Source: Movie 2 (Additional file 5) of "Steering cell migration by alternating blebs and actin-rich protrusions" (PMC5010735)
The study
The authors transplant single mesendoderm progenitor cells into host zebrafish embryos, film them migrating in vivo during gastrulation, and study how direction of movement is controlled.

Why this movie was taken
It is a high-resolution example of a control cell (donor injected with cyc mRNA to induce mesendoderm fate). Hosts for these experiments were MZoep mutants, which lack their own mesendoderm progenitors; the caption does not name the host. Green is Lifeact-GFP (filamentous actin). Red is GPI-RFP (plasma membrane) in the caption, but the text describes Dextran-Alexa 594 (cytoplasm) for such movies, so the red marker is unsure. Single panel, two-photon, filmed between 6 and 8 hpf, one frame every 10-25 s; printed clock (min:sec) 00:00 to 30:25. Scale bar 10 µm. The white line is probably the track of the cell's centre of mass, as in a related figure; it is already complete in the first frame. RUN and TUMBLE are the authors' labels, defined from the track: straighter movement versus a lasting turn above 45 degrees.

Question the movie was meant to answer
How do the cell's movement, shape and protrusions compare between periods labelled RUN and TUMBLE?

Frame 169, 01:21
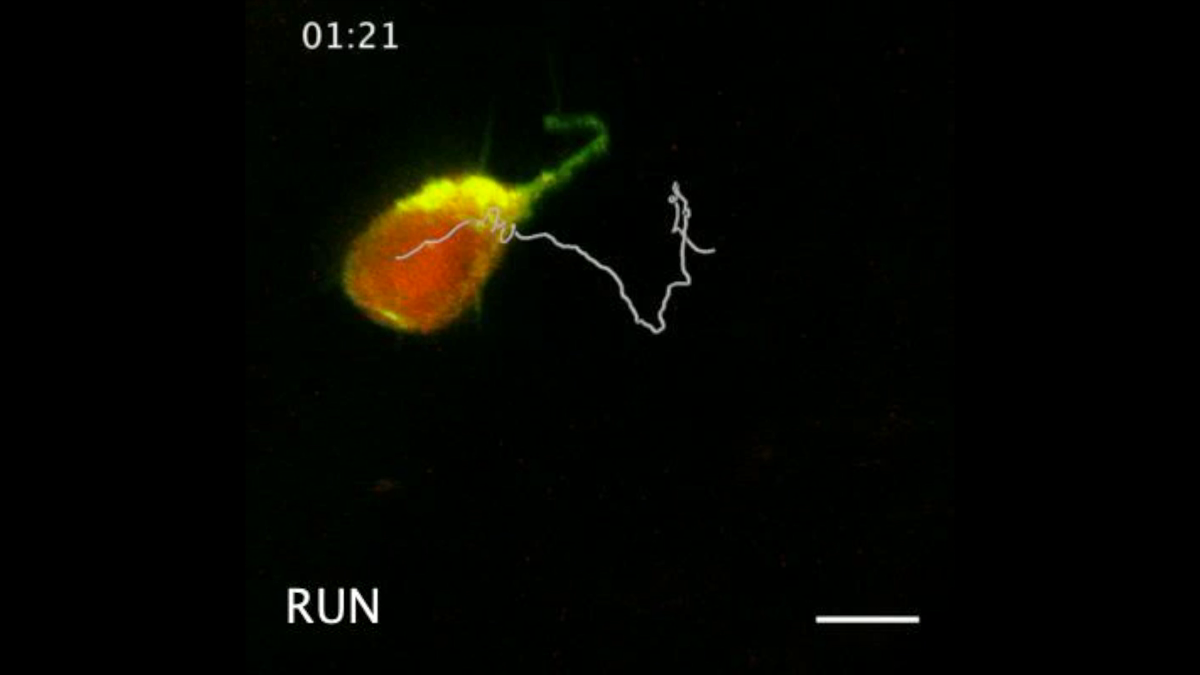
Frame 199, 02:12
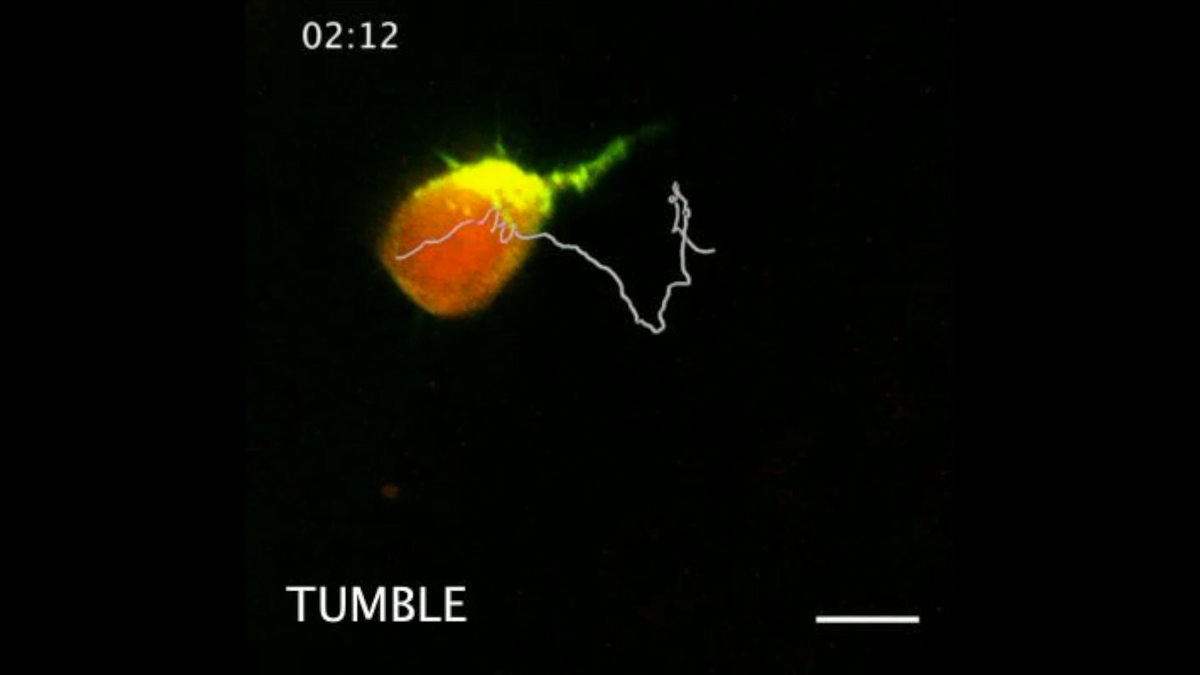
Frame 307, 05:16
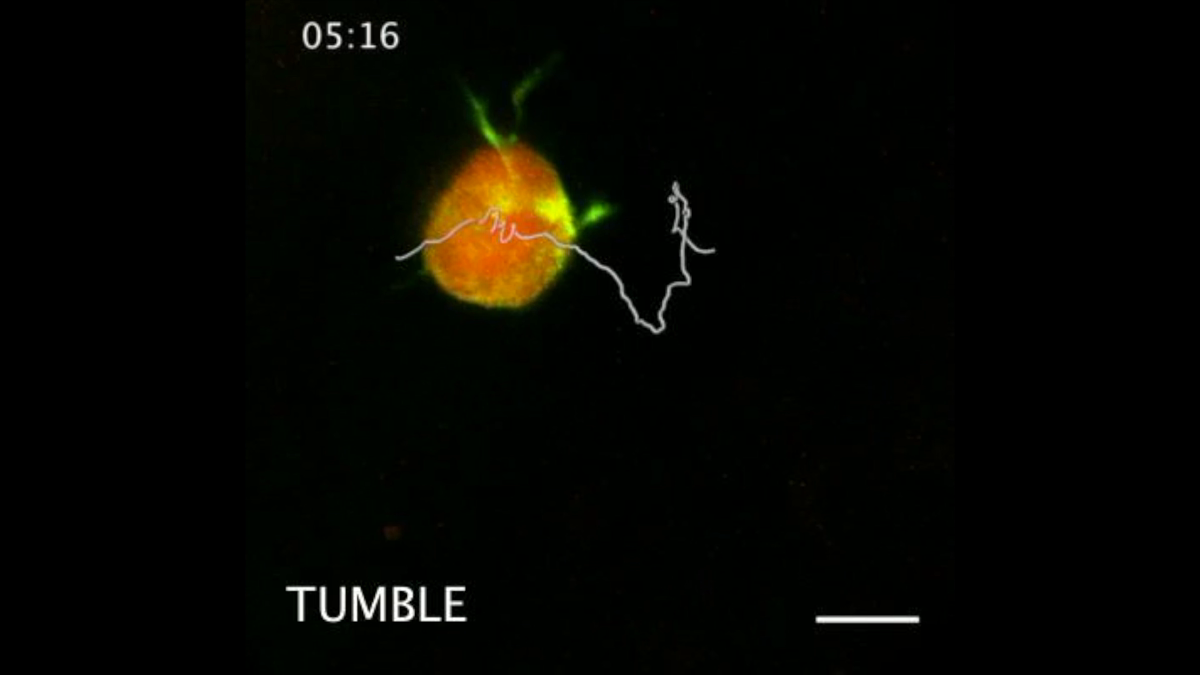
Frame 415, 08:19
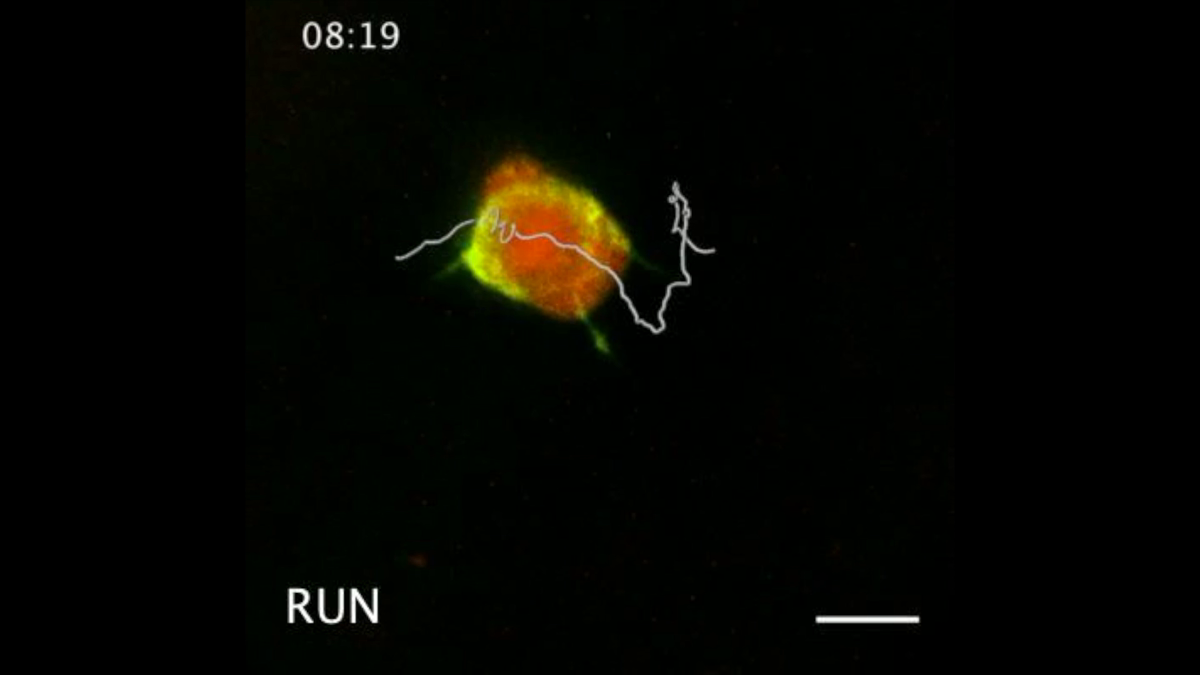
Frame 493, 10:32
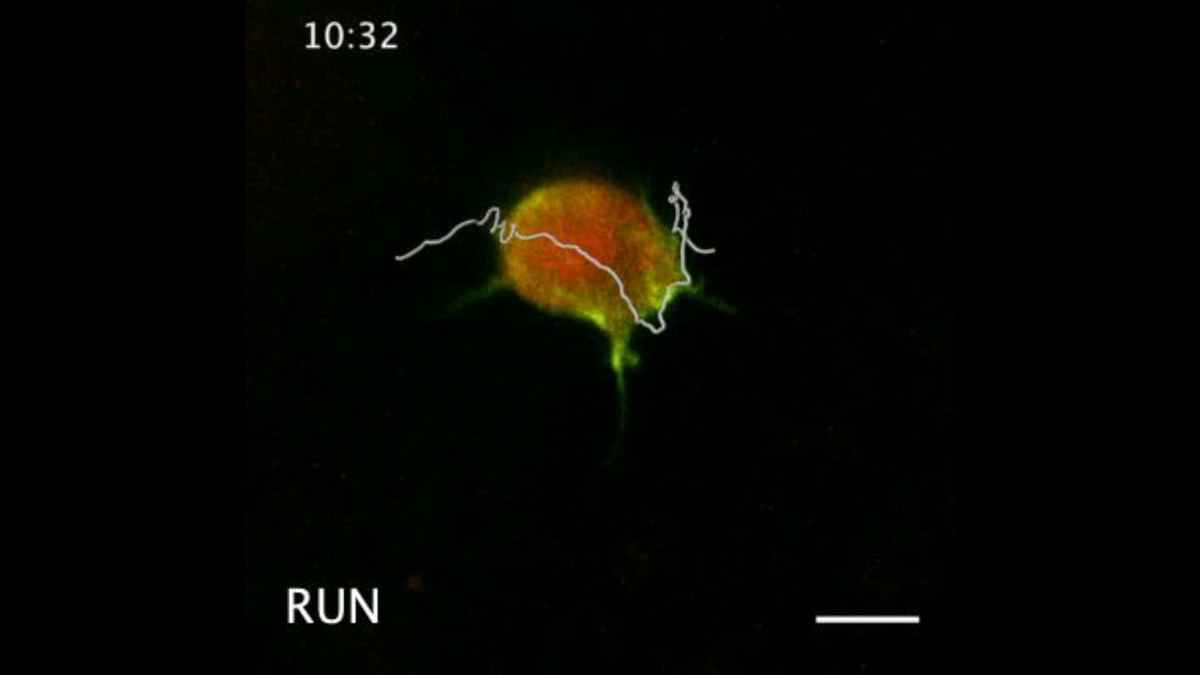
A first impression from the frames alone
Cortical actin and bleb-like bulges alternate between opposite sides of a rocking cell. Seen: Lifeact-GFP brightens in turn on the spike side and the opposite cortex, with a period near 95 s in the notes. Actin-poor, cytoplasm-filled bulges face the bright side (e.g. 05:05, 06:47, 07:49, 08:19), and the small zigzags of the track fall in this interval. Known: rounded, weakly attached cells can show travelling or alternating cortical contraction with blebs. Inference: a contraction-pressure-cortex regrowth oscillator switches on when front grip is lost, so part of the 'tumble' is shape rocking of the centroid and not a search for direction. The background does not describe this rhythm.

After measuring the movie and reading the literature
Actin circles a rounded embryo cell rhythmically
In one pause of one migrating zebrafish embryo cell, the actin layer brightened on one side and then the other about every 95 seconds for three to four cycles, mostly circling one way, while the cell bulged and swayed away from the bright side.

First the limits: this is one tumble of three in one control cell, three to four cycles, seen in projection. Myosin imaging, ROCK or myosin inhibition, 3D volumes and nuclear tracking could not be done, so the cause is untested.

What is seen is clear. As the long front spike shortens the cell rounds up, and for about five minutes its actin coat is bright on the spike side, then the opposite side, then back. An actin-poor bulge swells away from the bright side. At 03:34 the old cortex stays behind as a band while the top bulges beyond it; by 04:35 the top is filled with actin and has moved back.

The rhythm is 95-102 s. Opposite sectors are anticorrelated at -0.70 to -0.76 in raw green on the best axis, but only about -0.3 at 40 degrees. After correction for scanning the movie, p=0.03; across four movies it would not survive. The bright zone mostly travels counter-clockwise, 73 to 8 in power, although the second cycle is disordered. Circulation therefore describes it better than flip-flop.

The centroid sways 1.2 to 3 um, forming the small zigzags of the track. Actin brightens first and the cell shifts away about 10 s later, the order expected of a contraction, though in a periodic signal regrowth in the previous bulge gives an equivalent lag. Both edges and the red core move together, so this is not outline rocking alone.

Evidence against a general rule: tumbles 2 and 3 show no such rhythm, wild-type Movie 1 shows none (p=0.97, coarser sampling), and a weak 122 s window falls in a RUN. The ezrin morphant repeats the antiphase (-0.65) and a 104 s rhythm but not steady circling. CAEzrin is equivocal and Movie 3 untestable. Rolling under the projection remains possible.

The paper marks two of these blebs, at 03:33 and 07:47, in Figure 2d, and describes tumble blebs as frequent and randomly oriented, pooling their angles. I found no period or time order in what I read. Periodic travelling cortical waves are known in mouse blastomeres (PMC8982894), so this is at most a new case of a known behaviour. The useful question left is whether blebs that look random when pooled follow one another in order within a tumble; the authors' 11 run-and-tumble recordings could answer it.

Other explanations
1. Rolling or rocking of a fixed bright patch through the projection, about 18%, untested without 3D. For: edges and core move together, one-way sense. Against: spike bases near 90 and 10 deg keep their angle, the old cortex band stays behind the bulge.
2. Independent random blebs that look rhythmic, about 14%. For: 3-4 cycles, scan-corrected p only 0.03, disordered second cycle, none in wt Movie 1, none in tumbles 2 and 3. Against: antiphase and one-way power.
3. Stage or host jitter, about 2%. The drifting red speck correlates 0.21 with the centroid, but is a noisy marker (sd 1.14 um, larger than the cell sway), so this check is weak. Jitter would not move actin between sides.
4. Display, focus or bleaching, about 1%: antiphase holds in raw green and green/red over three detrending widths, though red also shows some antiphase.

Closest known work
Nearest opened: PMC8982894 (passages): periodic cortical contraction waves travelling round mouse blastomeres, persisting in isolated cells; pulsed contractions cited at 60-200 s. Same: period range, travelling, cell-autonomous. Differs: mouse cleavage cells, not migrating, no tumble. Left as new: only a 95 s circulating Lifeact pattern with blebs in one tumble of one zebrafish mesendoderm cell.
PMC4328143 (opened, passages): zebrafish progenitors, blebs treated as random contractility fluctuations leading to stable polarity; no alternating rhythm in the passages read.
PMC2994655 (opened, Methods passages and references only): ERM loss in the same progenitors; no rhythm found by word search.
Abstracts only: PMC4905281, PMC7380942, PMC6391022.
From memory, not tested: Paluch 2005, Salbreux 2007 (cell shape oscillations), circus movements of amphibian and fish blastomeres, which could make this fully ordinary. A title search did not return the 2005 paper.

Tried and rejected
Pure two-sided flip-flop: rejected, mostly one-way. Rhythm as a general feature of tumbles: not supported, 1 of 3 here. Strict tumble-only switch: weakened by a near-null-level window in a RUN. Pure outline change with a still body: not supported. Actin trailing the displacement: my first reading, wrong; lag signs and peak times show actin leading by about 10 s. Red speck as drift control: too noisy. R/G core as nuclear proxy: contaminated by green, not used. First run over the other movies gave no output, replaced by a check. Cumulative turns unstable to phase unwrapping, not used. Not run: thinning the main movie to 19 s as a sensitivity check for Movie 1.

